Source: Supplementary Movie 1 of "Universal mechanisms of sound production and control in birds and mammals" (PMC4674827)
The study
The authors remove the syrinx, the vocal organ of birds, from several species and mount it in a chamber. They control the air pressure in the bronchi and around the organ, and film it at high speed while it makes sound.

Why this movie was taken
The domestic (rock) pigeon was studied first because its syrinx is relatively simple. After a title card, the first part is lit from the front (incident light); the later part is lit from behind (transillumination) to show the inner outlines of the lateral vibratory masses (LVMs), the paired vibrating tissues. There is no fluorescent marker. Inner outlines traced by hand are drawn over the images: green for the right LVM, red for the left. The thin visible wires are electrodes for micro-electroglottography (an electrical measure of tissue contact), 18 µm in diameter according to the caption. Recorded at 4,000 frames per second (0.25 ms per camera frame) and slowed 133 times. No scale bar is known.

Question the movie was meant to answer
How, if at all, do the inner walls of the LVMs move while the syrinx makes sound, and what shape does the passage between them take?

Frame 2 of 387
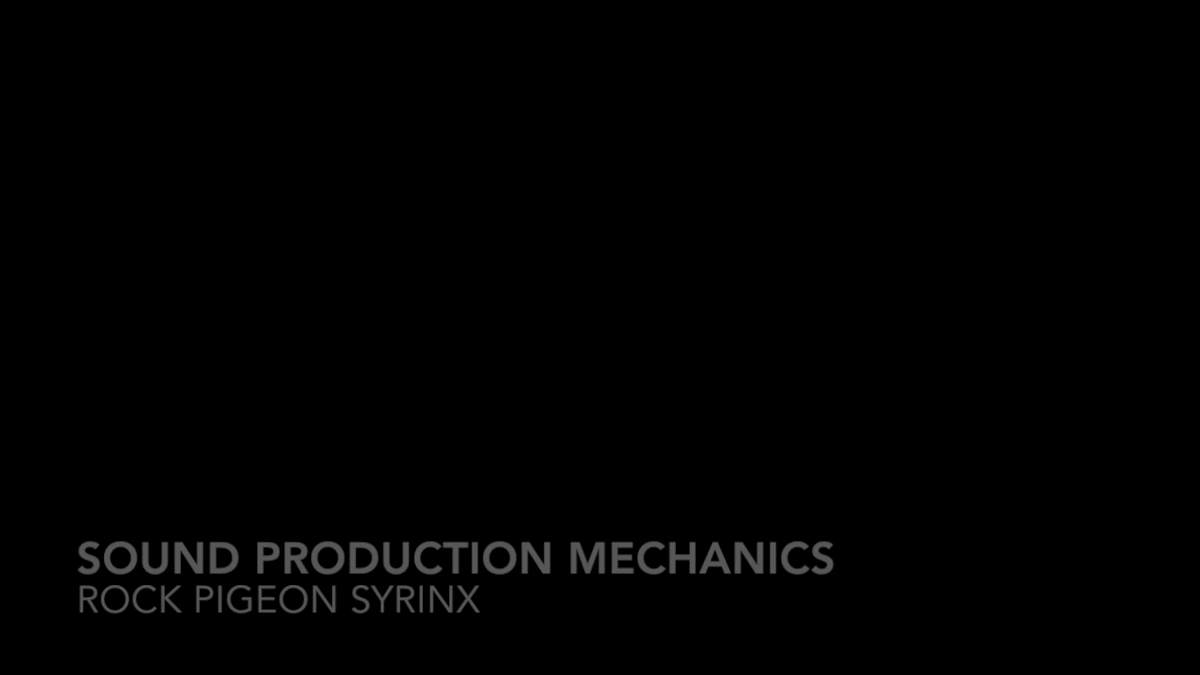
The pigeon's syrinx sits where the trachea meets the two bronchi, and its sound source is a pair of soft lateral vibratory masses (LVMs) facing each other across the airway. In the living bird, air driven from the air sacs through the bronchi passes between them, while pressure in the surrounding interclavicular air sac helps push them into the lumen and syringeal muscles adjust their position and tension. In this preparation the organ is isolated from the brain, so the imposed bronchial and surrounding pressures take over these roles, and any sustained vibration should come from airflow acting on tissue rather than from cycle-by-cycle nerve commands.

The open question is how flow feeds energy into the LVMs. In mammalian vocal folds, the passage typically converges during opening and diverges during closing, so air pressure on the walls is higher while they part than while they return, offsetting tissue losses. An aerodynamic whistle, by contrast, would not need such wall motion. Tracing the inner LVM walls can test whether the pigeon does something similar.

This frame holds only the title naming the rock pigeon syrinx; no tissue is visible, so whether the LVMs are resting, touching or vibrating cannot yet be judged.

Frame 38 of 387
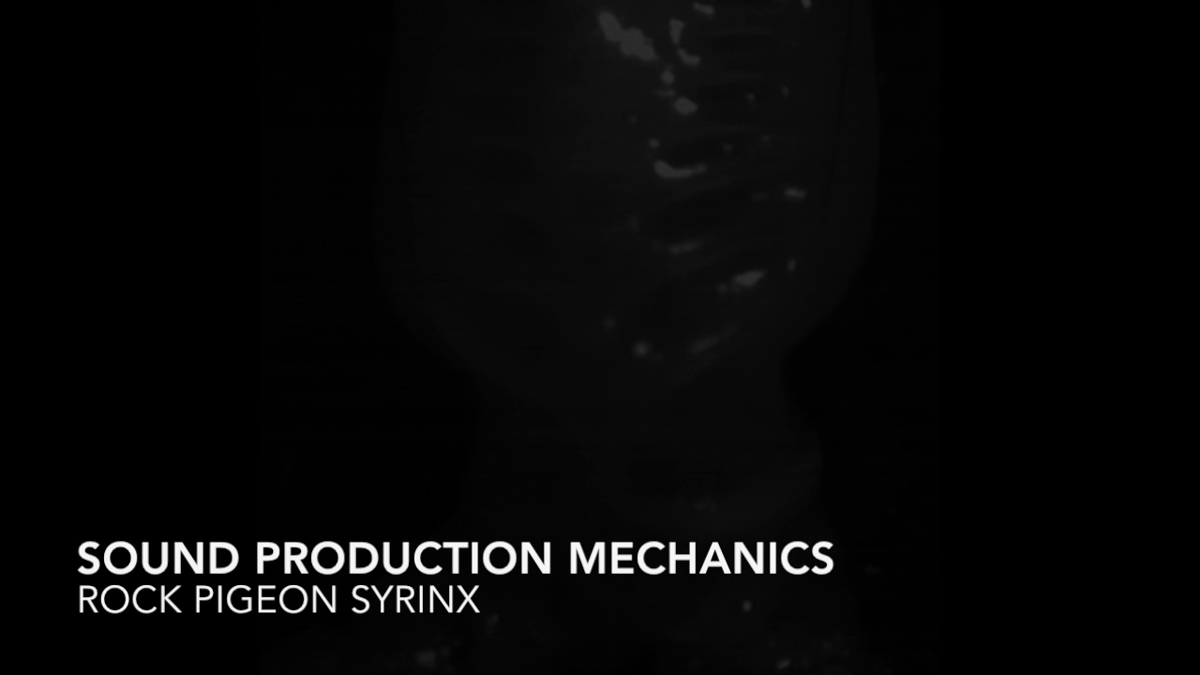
The syrinx comes into view for the first time, and its outline suggests a division of labour between stiff airway and soft sound source. The broad part bears stacked transverse ridges, probably the cartilage rings of the lower trachea, which hold the airway open under changing pressure. Beyond them the organ narrows to a waist, then bulges outward on at least one side. That smoother bulge may be the wall carrying an LVM, since in pigeons these masses lie just below the tracheal end, where less cartilage leaves the wall free to bend inward. This assignment is tentative while the tissue is so dim.

The organ's appearance is an editing fade-in, so it does not signal inflation or the start of vibration. With only the outer surface faintly visible, neither the LVMs' inner walls nor the passage between them can be judged.

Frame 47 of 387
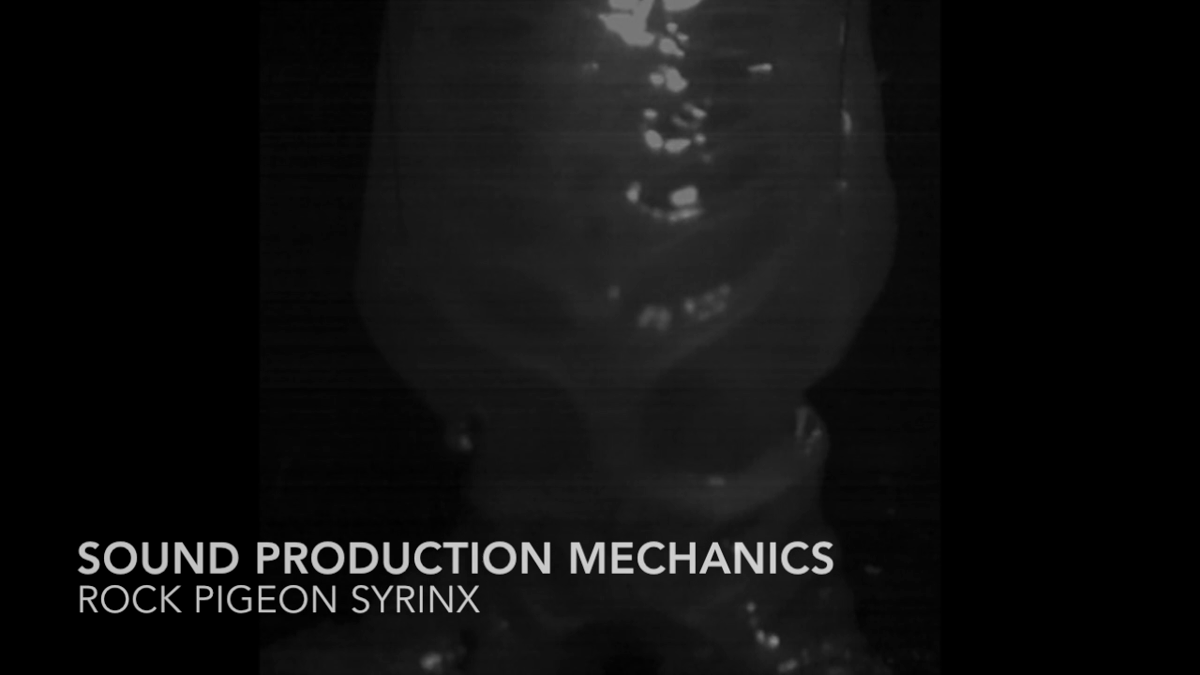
The syrinx is now visibly deforming, probably because air pressure inside is pushing against its walls. The broad ridged part swells outward on both sides and its lower shoulders move toward the bronchi, while the wet glints on its ridges regroup as the surface changes slope. The walls at the waist also shift: one side carries a small soft fold that changes shape, and the other becomes creased. The outline itself changes, so the fade-in alone cannot explain it; the larger step at the end spans a skipped camera frame and need not mean that the tissue sped up.

This weakens my earlier picture of a stiff upper tube: the whole organ appears to yield under load. Two rounded darker areas now flank a paler midline stem at the waist; they are probably the thin lateral walls that carry the LVMs.

If each movie frame is on average one camera frame, this took about 2 ms. No return stroke has been seen, so it could be inflation or part of a vibration cycle. The inner LVM walls remain hidden.

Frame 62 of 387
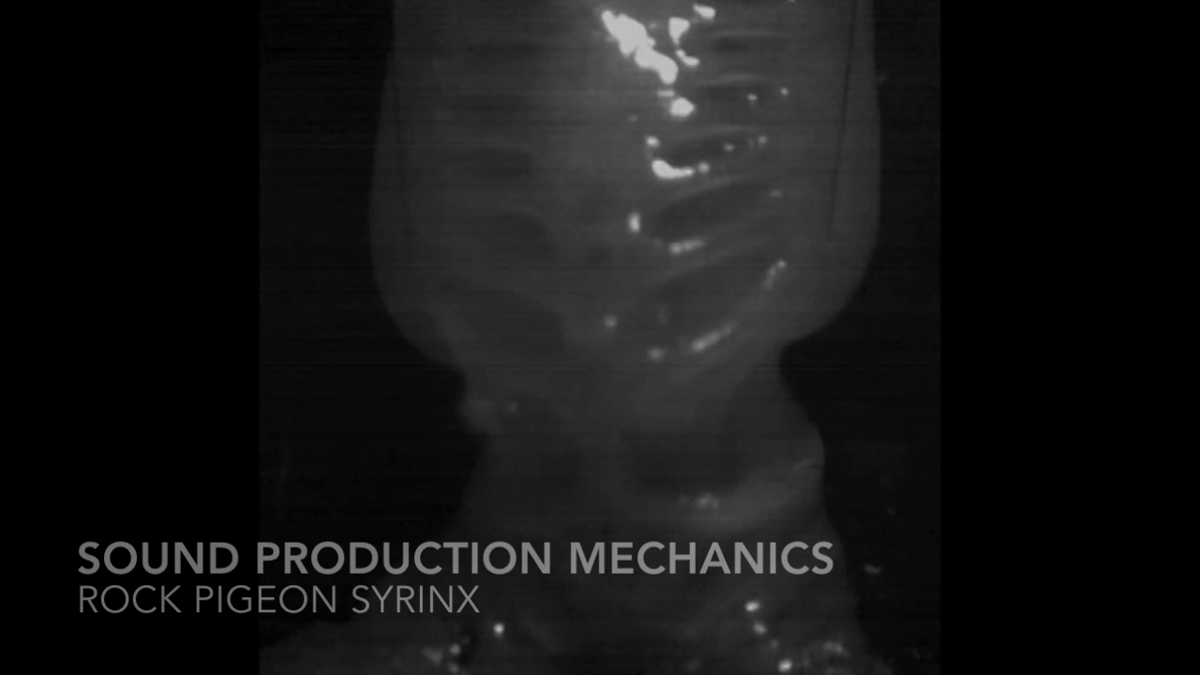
The syrinx has now made its return stroke, and another expansion is starting, so this looks more like vibration than the simple inflation I had left open. The ridged part draws inward while the waist fills out, until the outer walls run almost straight. The membranes between the ridges seem to sink into hollows, as if the pressure difference across them had fallen. The waist then pinches in abruptly, within about 1 ms, and the lower shoulders begin to bulge again without yet reaching their earlier width.

The waist therefore fills after the ridged wall has already swollen, following it with a delay. One possibility is that pressure builds below the LVMs and spreads the waist, then a pulse of air escapes past them, letting the waist collapse as the tracheal side swells. Direct pulling by the LVMs on the wall could look the same.

At one camera frame per movie frame on average, the interval is 3.75 ms and not quite a full cycle, so the rate must be below about 270 Hz. The inner walls remain hidden.

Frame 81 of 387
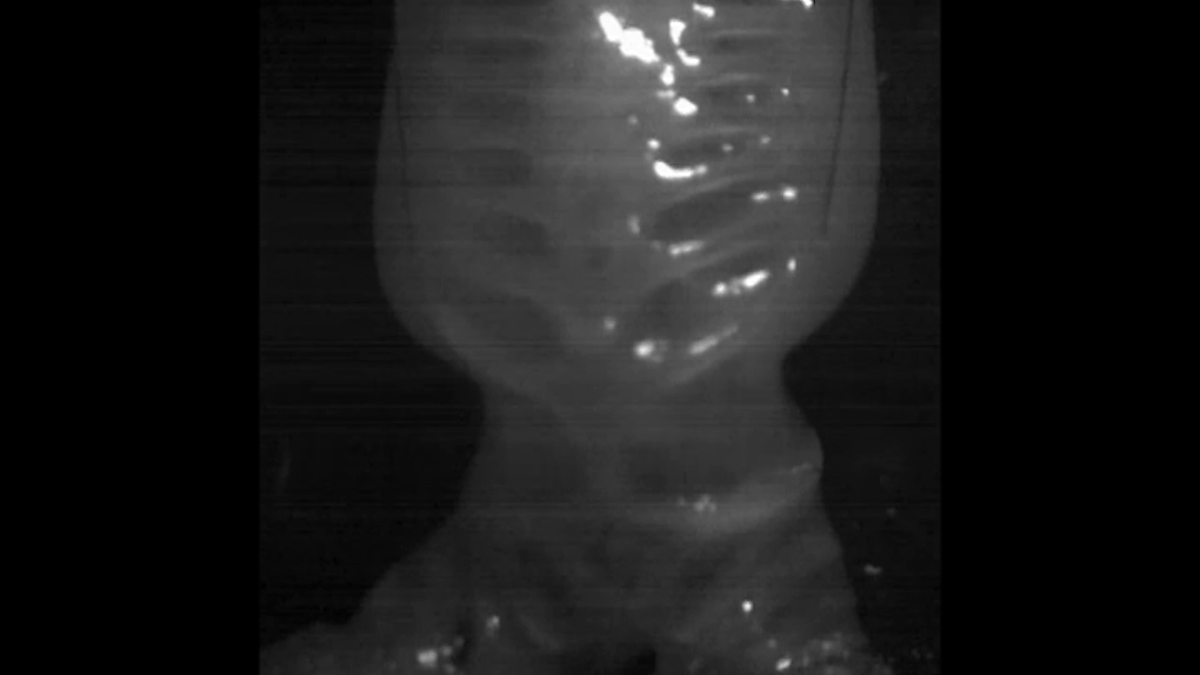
The pigeon syrinx has now gone through almost one complete cycle and come back near its earlier shape, which points to sustained vibration. The ridged part swells to its widest, and the swelling then spreads toward the bronchi until the waist is filled and the outer walls run nearly straight. The waist then collapses within about 1 ms, and a new swelling begins above it.

The waist reaches its widest roughly a third of a cycle after the lower ridged wall. The pale forked midline bar holds its place sideways while the sides move, so it is probably stiffer support for flexible lateral walls. A small fold pops out on one side of the waist only while it is pinched, suggesting slack wall that is later stretched smooth.

The waist's sudden collapse may accompany the LVMs swinging together, but the outer wall alone cannot show contact. A cycle of about 21 frames gives 5.3 ms, near 190 Hz. The stated slowing fits one camera frame per frame on average at 30 per second; about every sixth movie frame is a repeat, balanced by a skipped one, so single steps are uncertain by one camera frame.

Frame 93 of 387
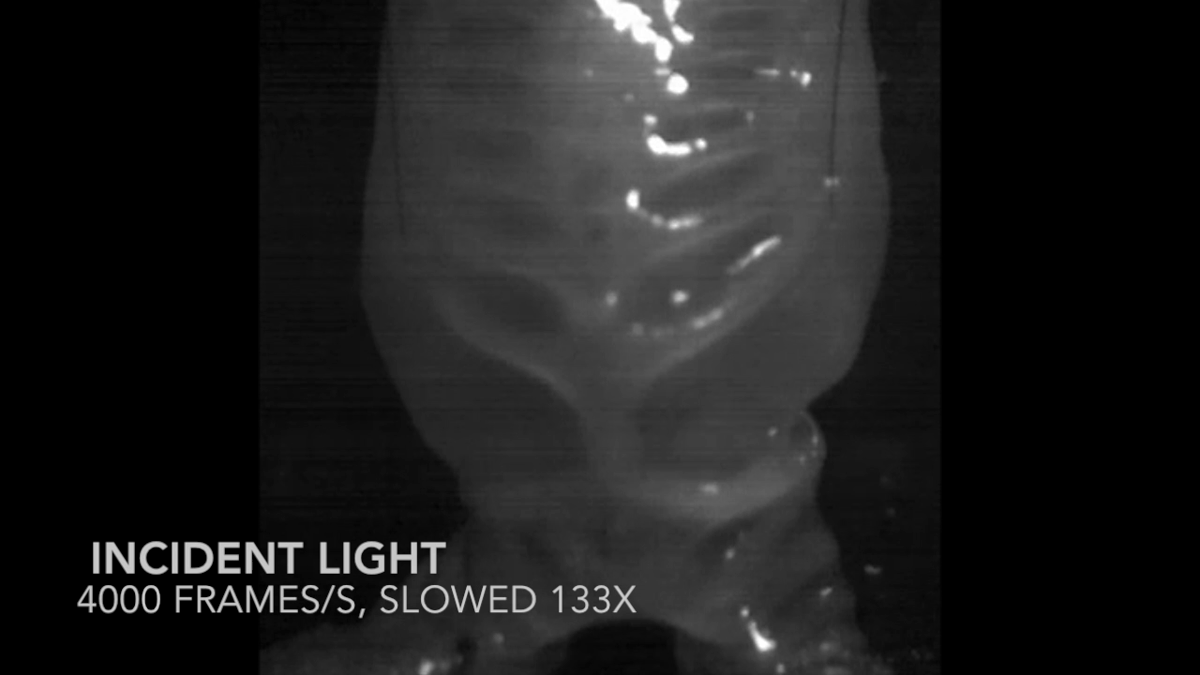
The pigeon syrinx runs through the filling half of a new cycle, and its outward bulge travels from the tracheal side toward the bronchi. The ridged wall swells first while the waist stays pinched and a slack fold pops out on one side. Within about 1 ms that fold is absorbed and the wall there fills almost straight, as if pulled taut. This is opposite to the bronchus-to-trachea airflow of normal expiration, so my idea that pressure below the LVMs spreads the waist first now looks less likely. A wave in the coupled LVM and wall tissue would fit, but the inner wall could move differently from the outer one.

The two sides differ: the opposite waist keeps its notch and curled fold, perhaps because of unequal tension or mounting. The midline bar and its arms now stand out between darker, probably thinner windows, supporting a stiff frame carrying flexible membranes. Contact between the LVMs and the shape of their passage remain hidden.

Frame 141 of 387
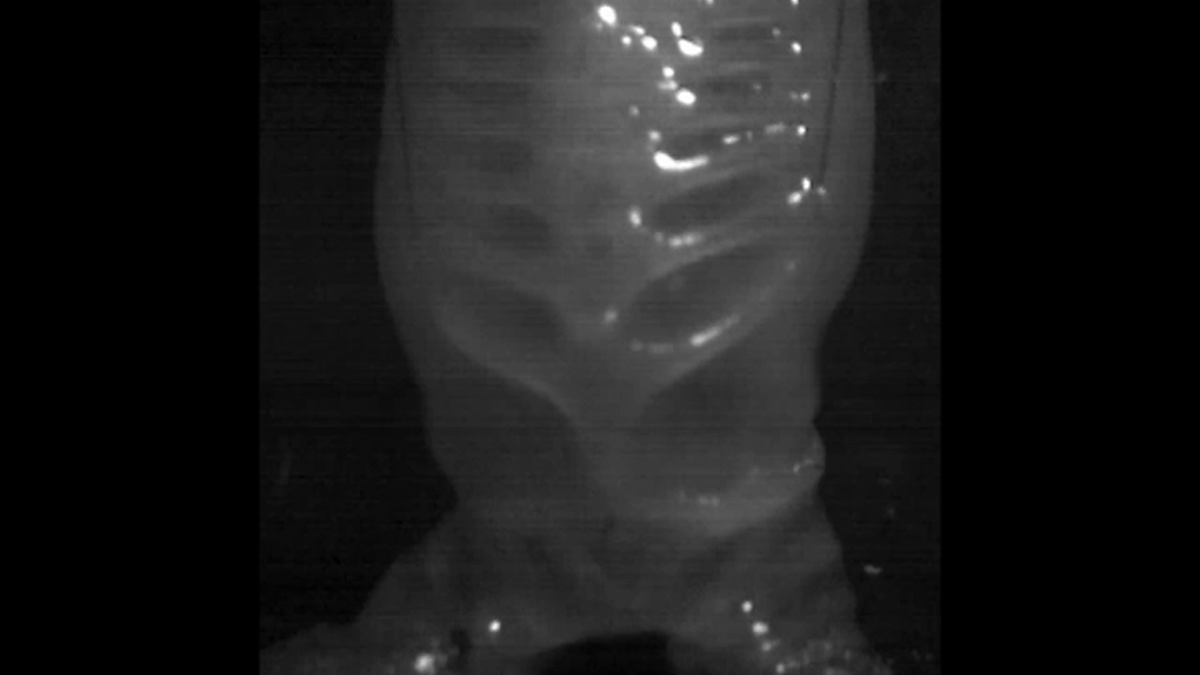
The pigeon syrinx keeps oscillating steadily through a little more than two further cycles, with no visible loss of amplitude, so energy input must still be matching losses. Matching phases recur about 21 frames apart, which puts the rate near 190 Hz. The interval ends with the ridged wall drawn in and the waist filled, the shape that precedes each abrupt collapse.

The travelling bulge repeats too. After the waist pinches, slack wall pops out on one side; later in the cycle the fold sits closer to the bronchi, and then it is absorbed as the wall above fills. My earlier contrast between the two sides needs correcting: the opposite notch does open almost fully, only later, so that side lags.

The windows between ridges flatten while the ridged wall is wide and sink as it narrows, consistent with a pressure swing inside the trachea. LVMs moving inward could displace air upward, or a pulse passing between them could raise that pressure; the outer wall cannot separate these.

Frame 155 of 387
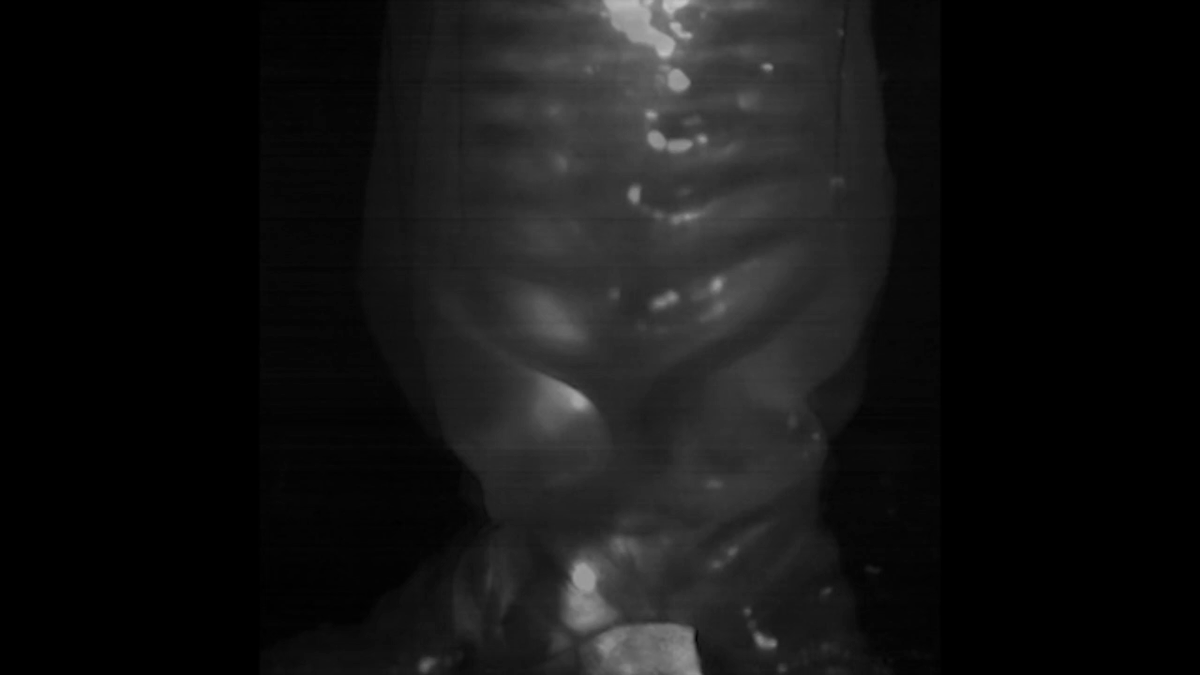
The syrinx completes one more abrupt waist collapse: the tracheal wall swells, the waist pinches within a few frames, and slack wall again pops out on one side. The movie then dissolves into the backlit recording, so the double outlines at the end mix two moments, and the overlapping shapes cannot be read as wall motion or timed as part of the cycle.

The new lighting tests my guess about the wall. The windows between the ridges and below the forked arms, dark under front light, now pass light, while the midline bar and its arms turn dark. This supports thin membranes stretched across a thicker, probably cartilaginous frame. The open space between the bronchi also lights up.

Below one arm, the window is bright beside the midline and dimmer toward the outer wall, perhaps because the thicker LVM blocks light there. No clear inner LVM edge can be followed yet, so contact and passage shape remain undecided.

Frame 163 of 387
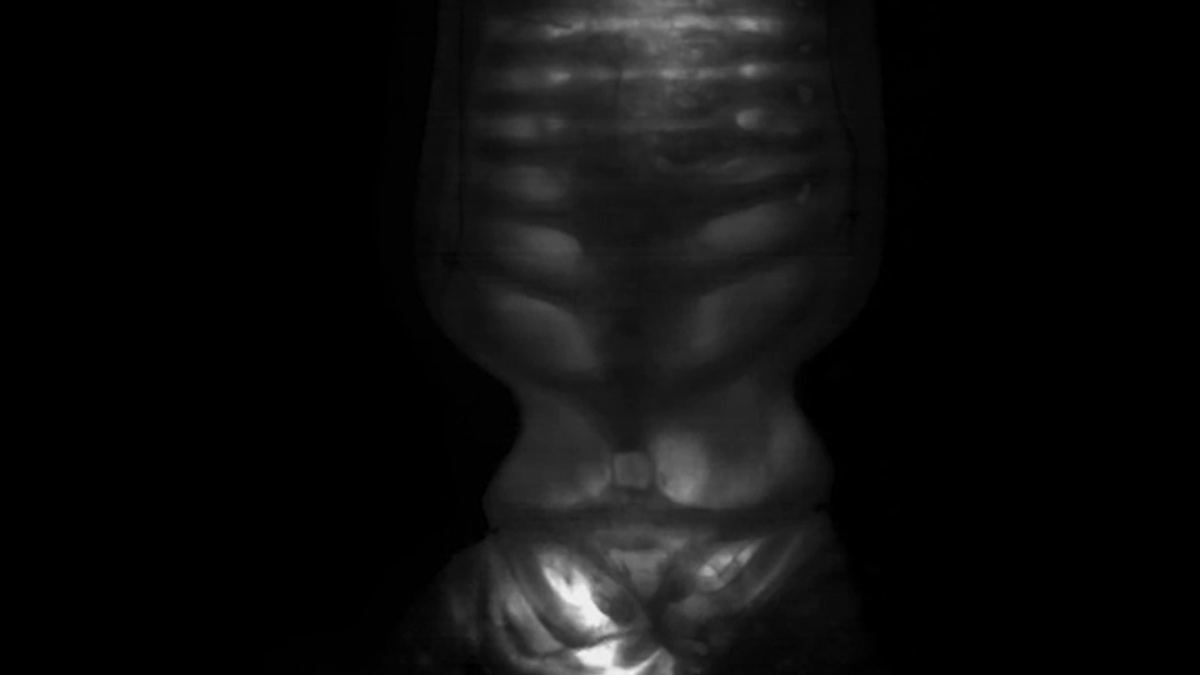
The backlit syrinx repeats the abrupt collapse: the waist is full with nearly straight walls, then pinches to an hourglass within about three frames (roughly 0.75 ms) while the tracheal shoulders bulge.

For the first time, light hints at the passage inside. It first passes beside the midline near the tracheal end of one window; this patch fades while a new one appears near the bronchi, mainly on the opposite side, and grows taller as the waist pinches. The dissolve makes brightness unreliable, but should not by itself dim one backlit patch as another brightens. If bright tissue marks open lumen and the darker zone beside it a thick LVM, the inner walls may be closing at the tracheal end and parting at the bronchial end, leaving the passage wider upstream.

That weakens my guess that waist collapse means the LVMs swing together: they may be parting there. Thinning or tilting tissue could also brighten these windows, so contact is unproven. A small translucent square at the foot of the midline bar is probably a membrane-covered gap.

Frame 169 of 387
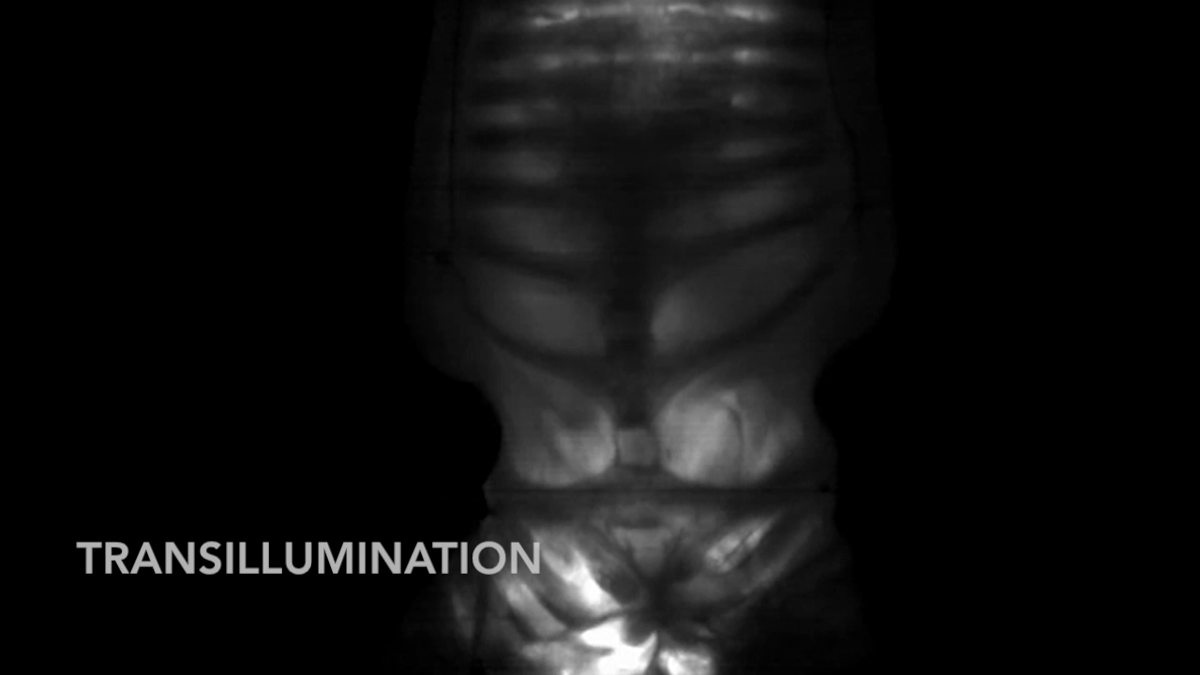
The pigeon syrinx stays pinched at the waist for this 1.5 ms while the passage between the LVMs probably opens further inside. The tracheal shoulders swell to a broad step above it. One lit patch beside the midline, first confined to the bronchial end, spreads toward the trachea until it nearly reaches the forked arm; the opposite patch starts later and stays smaller. The bronchi keep much the same brightness, so a changing lamp or fade cannot easily explain this. If these patches mark open lumen, the LVMs part first upstream and then downstream, the sequence expected of a mucosal-like wave, with a converging passage while it opens.

I treated brightness too simply as lumen: a second strip lights near the outer wall on both sides, then moves inward or merges, so thinned or tilted lateral tissue also transmits light. A curved dark line now borders the larger patch; because it has only just appeared, it is probably a tissue fold or LVM edge rather than a fixed wire. Closure and contact are not yet visible.

